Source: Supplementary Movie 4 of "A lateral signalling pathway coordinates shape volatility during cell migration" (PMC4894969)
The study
The authors use cultured human MDA-MB-231 breast cancer cells, set moving with active conditioned medium (ACM, collected from fibroblast L cells and containing exosomes), to ask how the planar cell polarity protein Prickle1 (Pk1) and proteins that bind it affect cell shape, the actin network and migration.

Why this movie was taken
Arhgap21 and Arhgap23, two related RhoGAPs, were found among the proteins that bind Pk1. Here both were silenced together with siRNA; three days later the cells were treated with ACM, and filming began 4 h after treatment. The cells stably express YFP-actin (shown in green), which reports where actin is. Spinning-disc confocal microscopy, single panel, 6 s between frames, 70 frames, about 7 min in all. No clock or scale bar is visible in the first and last frames, and the pixel size is not given. No control cell is shown in this file.

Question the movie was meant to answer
When Arhgap21 and Arhgap23 are both silenced, what do the cell's outline, its edge and its actin do over time?

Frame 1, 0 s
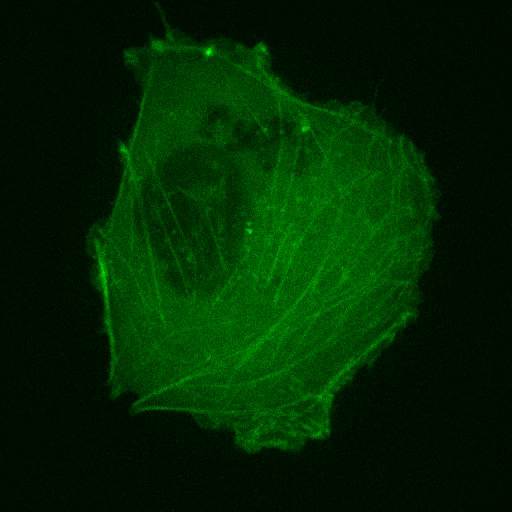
A migrating MDA-MB-231 cell advances by balancing two actin systems: branched networks that polymerise against the membrane and push out lamellipodia, and myosin-bearing bundles, anchored at adhesions, that pull the edge in. Rho GTPases set this balance, with Rac and Cdc42 favouring protrusion and RhoA favouring contractile bundles. RhoGAPs such as Arhgap21 and Arhgap23 switch these GTPases off locally; in other work Arhgap21 acts on RhoA, RhoC and Cdc42 [PMC8670086]. Pk1 binding may help place that brake, so silencing both GAPs during ACM-driven movement asks whether a cell can still confine contraction and protrusion to separate regions.

At the start this cell is broadly spread, without one clear leading edge. YFP-actin marks long stress fibres crossing the cell body and passing over or under the off-centre nucleus, which excludes the reporter, as does a smaller patchy zone beside it. Thick bundles line straight or inward-curved stretches of the margin, as expected of cables under tension between adhesions. Outside them, small ruffled protrusions emerge at several separate sites, the largest a meshwork flap at the lower margin, beyond a cable, and a thin actin filament extends from the upper corner, perhaps a retraction fibre. Prominent bundles would fit excess RhoA activity, but that is a guess: one frame shows neither activity nor dynamics, and there is no control here.

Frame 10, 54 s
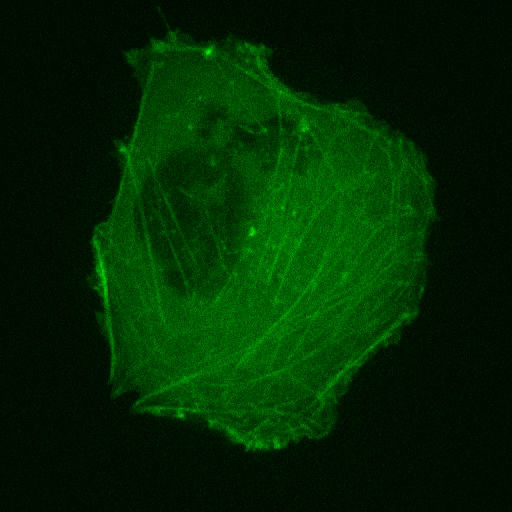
The cell is remodelling its thin protrusive rim within seconds, while the contractile frame behind it holds still. In the lower flap, the open actin meshwork seen at the start gives way to a rounded, ruffled rim with YFP-actin concentrated in spots along its tip. From about 36 s, a fainter lobe swells sideways from the flap, next to the diagonal cable. This fits fresh branched assembly, probably Arp2/3-driven, although folding of the rim could also brighten it. The tip itself gains almost no ground, so assembly there may be offset by retrograde flow or by lifting of the rim.

Protrusion also travels along the edge. A thin fringe beside the flap spreads outside the lower cable toward its anchored corner, covering about half a nuclear width by 48 s, and condenses into bright actin spots by 54 s. Neighbouring membrane may be recruited in turn as the older fringe folds back. The cables and most stress fibres keep their positions and the nucleus hardly moves, so protrusion is active but scattered and unproductive over this minute. Stable bundles suggest sustained tension balanced by firm adhesions; without a control, neither feature can be assigned to GAP loss.

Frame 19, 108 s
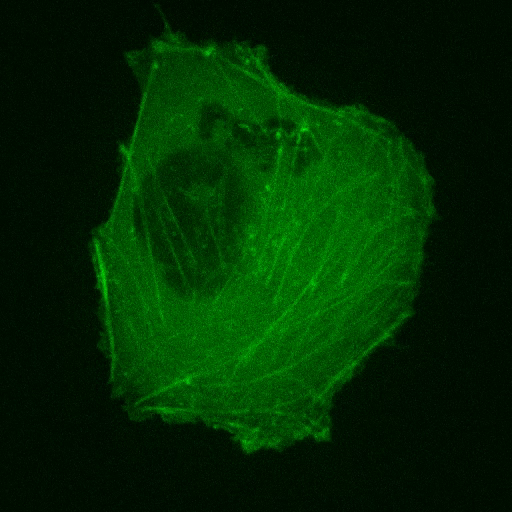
The cell moves its protrusive activity along the lower margin without committing to a front. The side lobe that swelled earlier does not last: its rounded edge brightens by about 72 s, then draws in and collapses into an angular, YFP-actin-rich corner. This fits membrane folding back with its actin after failing to adhere, although local contraction could do the same. Meanwhile, the fringe that had condensed on the lower cable swells out again from about 78 s, continues toward the anchored corner, and fills the notch there by about 96 to 108 s. Branched assembly, probably Rac- and Arp2/3-driven, can therefore push membrane beyond a bundle that looks tensed.

Most cables and stress fibres hold their places, but bright nodes appear on two long bundles, one near that corner from about 66 s and still present at 108 s. These may be sites of fresh actin assembly, crosslinking or strain repair; actin alone cannot distinguish them. Short actin strands also become clearer in the zone of low YFP-actin beside the nucleus. The broad rounded margin opposite the nucleus, beyond the far end of the diagonal cable, draws in slightly, so small gains and losses coexist and the cell body hardly moves.

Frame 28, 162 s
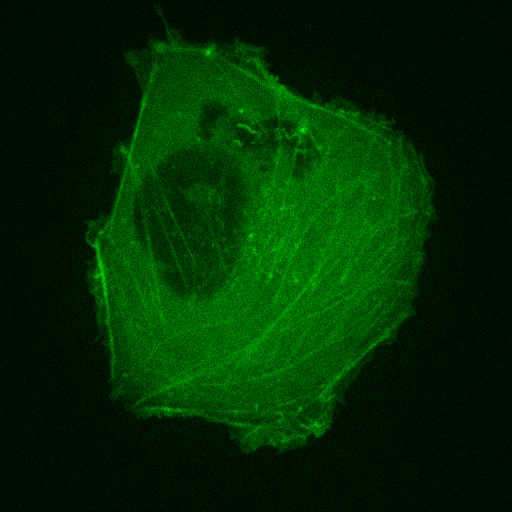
The cell takes back the ground it gained at the lower margin while ruffling begins elsewhere, so protrusion is still being redistributed. The thin sheet beyond the lower cable shrinks until, by 162 s, the edge beside the anchored corner lies almost on the cable, probably because membrane without firm adhesions is pulled or folded back. At the flap's side corner, a small rounded lobe swells again by about 114 to 126 s, then folds into a dense YFP-actin clump by about 138 to 150 s, so this site can reopen soon after a collapse. Meanwhile, small actin-rich ruffles grow outside the cables on the nuclear side and along the upper margin, and a faint sheet edges past the diagonal cable.

The bundles also remodel, although their anchored ends stay put. The node near the anchored corner fades after about 144 s, and two bundle segments now read as one smooth arc. Filaments may have been spliced or redistributed there, but a slight focus change could contribute. Beside the nucleus, curved actin strands stand out more in the zone of low YFP-actin, perhaps on vesicles or in slack bundles. The nucleus and overall outline barely move.

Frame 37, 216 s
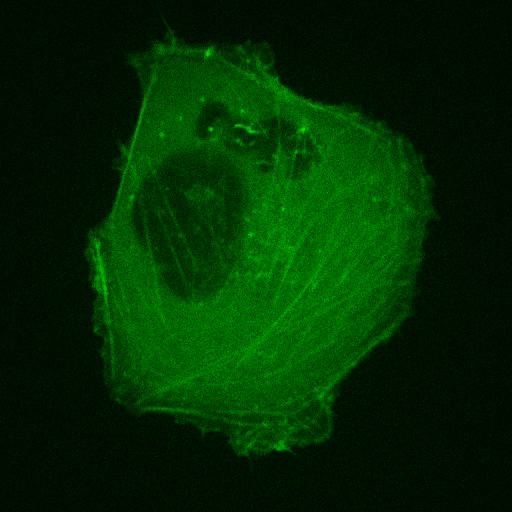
The cell restarts protrusion along the lower margin, at sites where it had just given ground, and different parts of the flap take turns. From about 168 to 186 s, the flap's shoulder on the anchored-corner side swells into a smooth, thinly labelled lobe, which turns ragged at about 192 s. The opposite side corner draws in over that time, then swells from about 204 s into a rounded lobe with a thin YFP-actin rim. The flap's dense, spotty actin opens into crisscrossing strands, and a narrow sheet creeps back beyond the lower cable. Renewed branched assembly after the collapsed network is dismantled would explain this, although unfolding of the ruffle could contribute. By 216 s a faint needle-like spike also projects beyond the flap's tip, probably a filopodium.

On the upper margin, ruffles curl into small loops, perhaps folded membrane or early cups, and the fringe outside the nuclear-side cable widens. The cables keep their anchorage. Some inner stress fibres look fainter while a few more actin spots show between the nucleus and the upper margin from about 192 s; these could be actin-coated vesicles, but a small upward focus shift would give both changes. No front has emerged.

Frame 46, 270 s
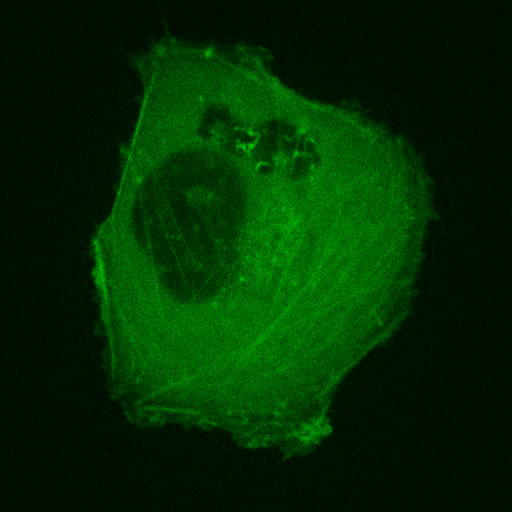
The cell repeats its protrusion-collapse cycle at the lower margin, with neighbouring stretches out of phase. The flap's rounded side lobe first gathers YFP-actin along its rim, from about 228 to 252 s, then crumples by 264-270 s into a dense, actin-rich clump. This is the third fold-back at this corner in under five minutes, so the site can reassemble a network but not stabilise it, probably because new adhesions fail to form or mature there. The needle-like spike beyond the flap's tip lengthens at 222 s and is gone by 228 s, so straight bundles are as short-lived as the sheets. By 264-270 s a fainter, pointed sheet emerges from beneath the clump.

Meanwhile the sheet beyond the lower cable advances with a jagged edge until about 240 s, spreads to the anchored corner, and then ruffles along its border. The lower cable stays distinct near that corner but fades toward the flap. It may be thinning there, although the inner stress fibres also blur at 270 s, so slight defocus could contribute. Beside the nucleus, bright actin arcs now outline rounded, reporter-poor compartments, favouring coated vacuoles over slack bundles. The nucleus and overall outline hold, with no dominant front.

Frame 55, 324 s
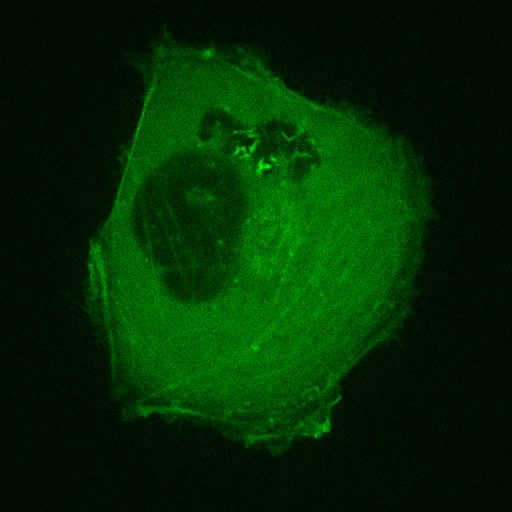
The cell again shifts protrusion around its periphery, withdrawing sheets at some stretches as others spread. At the flap's tip, a faint sheet with short pointed spikes pushes out between about 276 and 294 s, its farthest reach so far, then folds back by 300 to 306 s into a dense YFP-actin line along the tip. A new faint lobe pushes past that line by 318 to 324 s. Beyond the lower cable, the sheet also folds back between 276 and 300 s, leaving a compact, actin-rich edge against the cable and its anchored corner. Both probably never adhered firmly. The cable now reads continuously toward the flap, so disassembly there is less likely.

Meanwhile, a thin sheet widens outside the nuclear-side cable from about 288 s, reaching its greatest width at about 300 to 312 s, and by 324 s it carries actin strands alongside the bundle. Membrane spreads into the notch beside the diagonal cable by about 300 s and is looped and ruffled by 324 s. Recycled actin could feed this regrowth, but YFP-actin cannot trace it.

Actin between the reporter-poor compartments becomes brighter and more branched, suggesting active remodelling on their surfaces. The nucleus and cable anchorages barely move.

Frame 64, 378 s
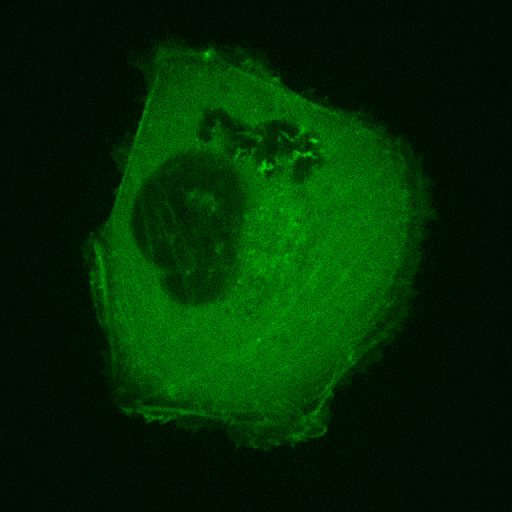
The cell is reopening the flap, so this site keeps its ability to rebuild a network even after repeated collapse. The dense side corner persists to about 348 s, breaks into YFP-actin spots by 360 s, and by 378 s has swollen into a rounded lobe with a thin rim, a smaller one than before. Over the same period, the flap's heavy strands give way to a fainter, broader sheet, with a fine spike at its shoulder from about 348 to 372 s. Severing of old filaments, perhaps by cofilin, followed by new branched assembly would fit, although unfolding could contribute.

At the anchored corner, a small rounded lobe with a bright actin rim spreads from about 330 to 348 s, then folds toward the cable's end. The looped ruffles in the notch straighten against the diagonal cable by about 348 s, probably folding back onto it, and a faint sheet later extends outside that cable. A jagged fringe regrows beyond the lower cable, whereas strands outside the nuclear-side cable draw closer to it.

Actin around the reporter-poor compartments dims nearer the nucleus and brightens on the far side, so these coats turn over within a minute. The cables stay anchored and the nucleus stays in place, with no dominant front.

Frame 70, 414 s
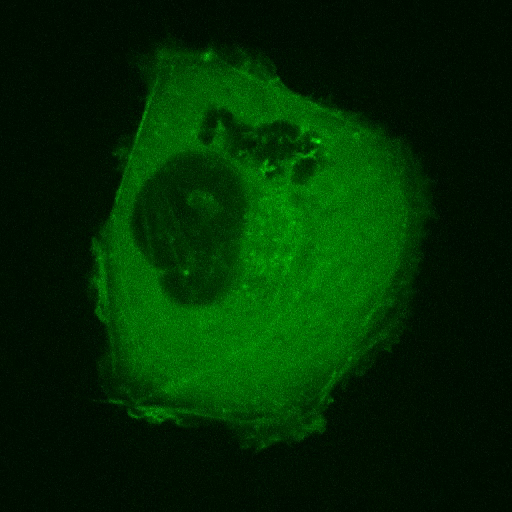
The cell sends out a thin, straight actin spike from its anchored lower corner, longer-lived than the brief spikes that left the flap. A short actin-rich point lengthens there from about 384 s and carries a fine filament into previously empty space by 402-414 s, roughly in line with the lower cable, while a faint sheet spreads on the nuclear side of its base. Because the edge does not withdraw, a filopodium is likelier than a retraction fibre; Cdc42-driven bundling would fit loss of Arhgap21, but that is a guess. A filament settling into focus is also possible.

Nearby, the fringe beyond the lower cable curls into dense, YFP-actin-rich ruffles, with a second fine spike at about 402-408 s. The flap's side lobe loses its smooth rim by about 396 s and crumples into a ragged clump, so this latest opening fails like the earlier ones. Actin around much of the reporter-poor zone dims further, although it stays bright on the far side.

Over seven minutes, the cables and nucleus hold while protrusions cycle without producing a dominant front. The edge is active but unpolarised; without a control in this movie, the cause remains open.

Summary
A migrating cell moves when branched actin pushes out membrane, adhesions hold the new ground and contractile bundles pull the rear in; Rho GTPases, restrained by RhoGAPs, coordinate these steps. This cell kept its edge active without forming a front. At 0 s, YFP-actin marked stress fibres, inward-curved marginal cables and scattered ruffles. The lower flap's side lobe swelled at about 48, 120, 216 and 378 s and folded back each time, while the flap's other shoulder and tip protruded at other moments (168-186 and 276-294 s). A fringe spread along the lower cable toward its anchored corner from 0 to 108 s; sheets there grew again by about 240 s and from about 380 s, folding back between, probably because adhesion was weak. Short-lived spikes left the flap, and a longer one the lower corner by 402-414 s. Actin around compartments beside the nucleus peaked at about 300-324 s, then partly dimmed. The cell's footprint at the end overlapped that at the start by about 93%. Many stress fibres faded while the nucleus grew larger and sharper in the plane, which suggests upward focus drift, so late fibre stability or loss cannot be judged.

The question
The movie answers this partly. With both GAPs targeted, this cell keeps a broad, angular outline with little net movement (0, 216 and 414 s). Its edge repeatedly ruffles, spreads and folds back at many sites, with no lasting leading lamellipodium (108, 216, 324 and 414 s). Its actin forms thick marginal cables and many stress fibres, clearest at 0 and 108 s; their later fading is probably largely focal. In the study's separate control movie, a cell instead keeps ruffling lobes at fixed sites between smooth, inward-curved margins, and it too moves little in seven minutes. The difference is therefore where protrusion is allowed, more than whether the cell travels. A Pk1-silenced cell, in another movie, is also broad, with marginal cables and ruffling along much of its edge. Prominent bundles and unconfined protrusion would fit excess Rho-family activity. However, one cell per condition, no measure of knockdown and only seven minutes cannot show that GAP loss causes this, or which GAP matters.

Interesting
1. Actin arcs and branches assemble around reporter-poor compartments beside the nucleus. Separate clusters peak at different times, near 306, 324 and about 400 s, and one loses most of its signal within a minute, which focus drift alone would not give. They could be coats on macropinosomes, which in other cells carry a dense actin coat transiently after forming [PMC8590015], or on endosomes, where WASH drives Arp2/3 [PMC3380866], including vacuoles holding exosomes. I am fairly sure actin remodels there; compartment identity is unknown. Dextran uptake, Rab7 and Arp2/3 markers in z-stacks, with and without knockdown, would test this.

2. The flap corner rebuilds and collapses at least four times, at irregular intervals of roughly 70 to 160 s, while its neighbours protrude out of phase. It may retain an actin-nucleating signal but lack maturing adhesions. In other work, RhoA activity rises before retractions and Rac1 before protrusions [PMC8942371]. The cycling is clear, the mechanism a guess. Kymographs with paxillin, Rac and RhoA reporters, in control and knockdown cells, would test it.

3. The cell makes finger-like processes of at least two kinds. A filament from the upper corner, present at 0 s, shortens from about 200 s and is almost gone by 360 s, partly perhaps through defocus; it could be a retraction fibre. Fine spikes leave the flap at about 216-222 and 288-294 s and the lower corner at the end, and are more likely filopodia; certainty is low. Myosin-X or fascin imaging with z-stacks and Cdc42 inhibition would distinguish them.

